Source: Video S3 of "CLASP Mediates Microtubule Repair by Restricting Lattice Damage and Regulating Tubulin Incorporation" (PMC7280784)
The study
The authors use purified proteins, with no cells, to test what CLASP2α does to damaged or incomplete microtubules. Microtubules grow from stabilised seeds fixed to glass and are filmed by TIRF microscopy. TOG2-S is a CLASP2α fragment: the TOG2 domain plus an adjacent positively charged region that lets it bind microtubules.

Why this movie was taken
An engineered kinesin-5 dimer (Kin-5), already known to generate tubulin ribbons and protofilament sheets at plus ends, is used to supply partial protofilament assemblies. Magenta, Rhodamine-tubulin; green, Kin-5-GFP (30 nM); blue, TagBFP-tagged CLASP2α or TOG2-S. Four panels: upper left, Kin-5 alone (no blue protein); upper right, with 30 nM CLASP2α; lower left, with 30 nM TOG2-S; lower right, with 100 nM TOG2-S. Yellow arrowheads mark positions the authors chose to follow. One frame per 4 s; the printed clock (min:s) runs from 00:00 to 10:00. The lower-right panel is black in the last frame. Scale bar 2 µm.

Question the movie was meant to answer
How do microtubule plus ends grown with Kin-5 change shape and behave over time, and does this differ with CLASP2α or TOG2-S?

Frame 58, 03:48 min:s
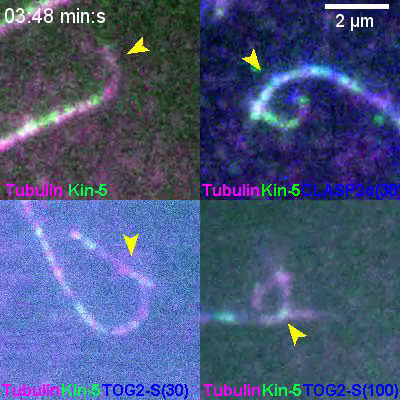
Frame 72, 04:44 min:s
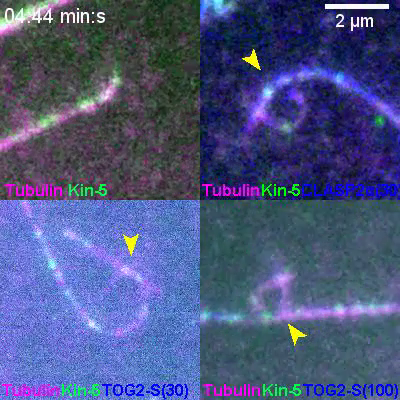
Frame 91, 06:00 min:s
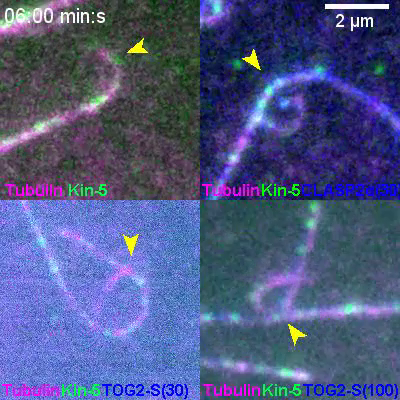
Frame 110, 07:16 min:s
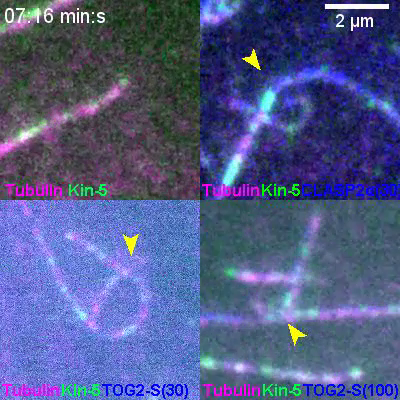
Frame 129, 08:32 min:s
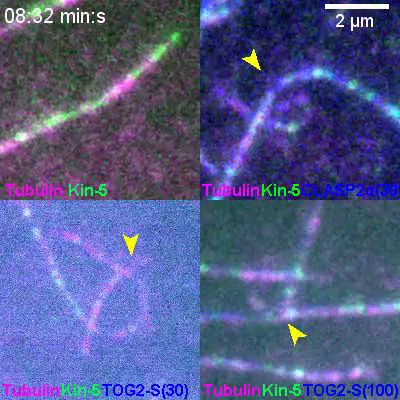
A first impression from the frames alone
One plus end becomes several persistent branches, a possible multiplication of microtubule ends. Seen: at 100 nM TOG2-S one curl comes to carry a straight shaft extension, an upright branch, a rod and a short stump. At 30 nM it yields a straight prong and an inward branch beside the arc, and with CLASP2α a long outgrowth and an opposite spur beside the spiral. Several branches look about as bright in tubulin as the lattice they leave. Inference: if protofilaments were merely divided, daughters should share the parent's tubulin signal. If each widens sideways toward a tube, stabilised sheets could act as templates for new microtubules without a nucleator. Crossing filaments that landed on the glass remain an alternative for the fastest arrivals.

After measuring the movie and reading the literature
One curled microtubule end becomes several microtubules
In all three fields that contain CLASP or its TOG2-S fragment, one curled, incomplete microtubule end turns into several straight arms; this is real in the movie, but it is the result the source paper itself reports and counts.

What cannot be tested here comes first: no measurement in this movie shows that an arm is a closed tube, and there is one curl per condition.

The observation itself holds. In 3 of 3 panels with CLASP2α or TOG2-S, a curled end made by the Kin-5 motor gives rise to several straight arms; in the single Kin-5-alone panel it does not. The list of arms needs correcting. The 'rod' and 'stump' at 100 nM appear when the ring's rim snaps straight between frames 97 and 98, and the 30 nM prong is lost at frames 83-84. The CLASP2α spur is probably a minus end, since motors run from it into the spiral (z 3.1, limit 2.8).

Do the daughters merely share one microtubule's tubulin? Their sum exceeds one microtubule in 3 of 3 panels, but by how much depends on the reference. At 100 nM it is 2.2-3.3x. With the fresh parent as reference it is 1.2-1.5x at 30 nM for both arms together, and 1.2-1.3x with CLASP2α; against the bleached parent both reach about 3x. Net addition is clear at 100 nM and only likely in the other two, because height and display scaling are uncalibrated.

Are the fastest arms stray filaments? Two arrive too quickly for polymerisation. Kin-5 runs outward from the junction on both (z 5.5 and 4.8) and on the straightened 30 nM tip (z 8.3), as on the parent of known polarity (z 10.3). The other three arms gave no significant direction. A precursor along the future axis is clear for the 100 nM shaft (23 to 290 units) and not for the CLASP2α outgrowth (59 to 128), so landing remains possible for that one.

The likeliest account, about 75%, is that incomplete sheets are protected, widen, straighten, sometimes break, and grow. Closure, sideways addition and the causal role of CLASP are inferred.

All of this is the source paper's own conclusion. Its text says curled ends were converted into multiple straight microtubules and proposes sideways extension into tubes. Figure 2A draws it, 2D counts ends for 26-95 plus ends per condition, and 2B, 2E and 2F show fields of this movie. The graphical abstract and Fig S1 add nothing on branches. Earlier work reported bifurcated Kin-5 ends and CLASP recovery of incomplete ends. The other four movies lack Kin-5. The finding is sound but ordinary for this paper, so it scores low.

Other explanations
1. Division of existing protofilaments with little lateral growth: about 15%. For: Kin-5 alone is published to bifurcate ends; arms sum to only 1.2-1.5x the fresh parent at 30 nM and 1.2-1.3x with CLASP2α, which height or scaling error could produce. Against: 2.2-3.3x at 100 nM.

2. Independent filaments landing on the curl: about 7% overall, concentrated on the two abrupt arms. For: both arrive too fast for polymerisation; the precursor test was clear for only one. Along the future axis, 12-34 px from the junction, signal rose from 23 to 290 for the 100 nM shaft, but only from 59 to 128 for the CLASP2α outgrowth, within the range of other directions; that prong is visible only close to the junction. Against: 2 of 2 carry motors outward from the junction, although chance would give this 1 time in 4.

3. Side nucleation from an intact wall: about 3%. Against: all origins lie on the curl or bend. For: nothing specific.

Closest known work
Nearest: PMC7280784 (source; passages and Fig 2 opened): same fields, observation and interpretation, counted over 26-95 plus ends per condition. What is left as new is only my per-arm tubulin sums and motor polarity, which support the authors' model without adding a result.

PMC4600729 (passages opened): Kin-5 dimer alone gives curved, bifurcated and ring-shaped ends; in the example described, the branches straighten and anneal into one microtubule.
PMC6035287 (passages opened): CLASP2α and TOG2 stabilise incomplete, often curled ends, allow recovery to one tube, and promote templated nucleation; not several tubes from one end.
PMC11722292, PMC12350680, PMC8798045 (SSNA1; search abstracts only): a different protein; the first mentions lattice-sharing branching.

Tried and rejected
My first draft gave 2-3.5 microtubule equivalents for the arms; the check with stricter references lowered this to 1.2-3.3. It also claimed a precursor prong for both abrupt arms; the directional test supports only the 100 nM shaft. Rod as a new outgrowth: rejected. Polarity of rod, upright, inward branch alone, spur alone and the Kin-5-only shaft: inconclusive. Paths joining the parent arc to the inward branch (z 7.0) or the prong to the tip (z 5.7) were positive but are dominated by the longer segment, so not counted as arm evidence. Edge-tracked slopes for the inward branch and prong failed and were discarded. A 30 px cap in the first correlation was widened to 60 px.

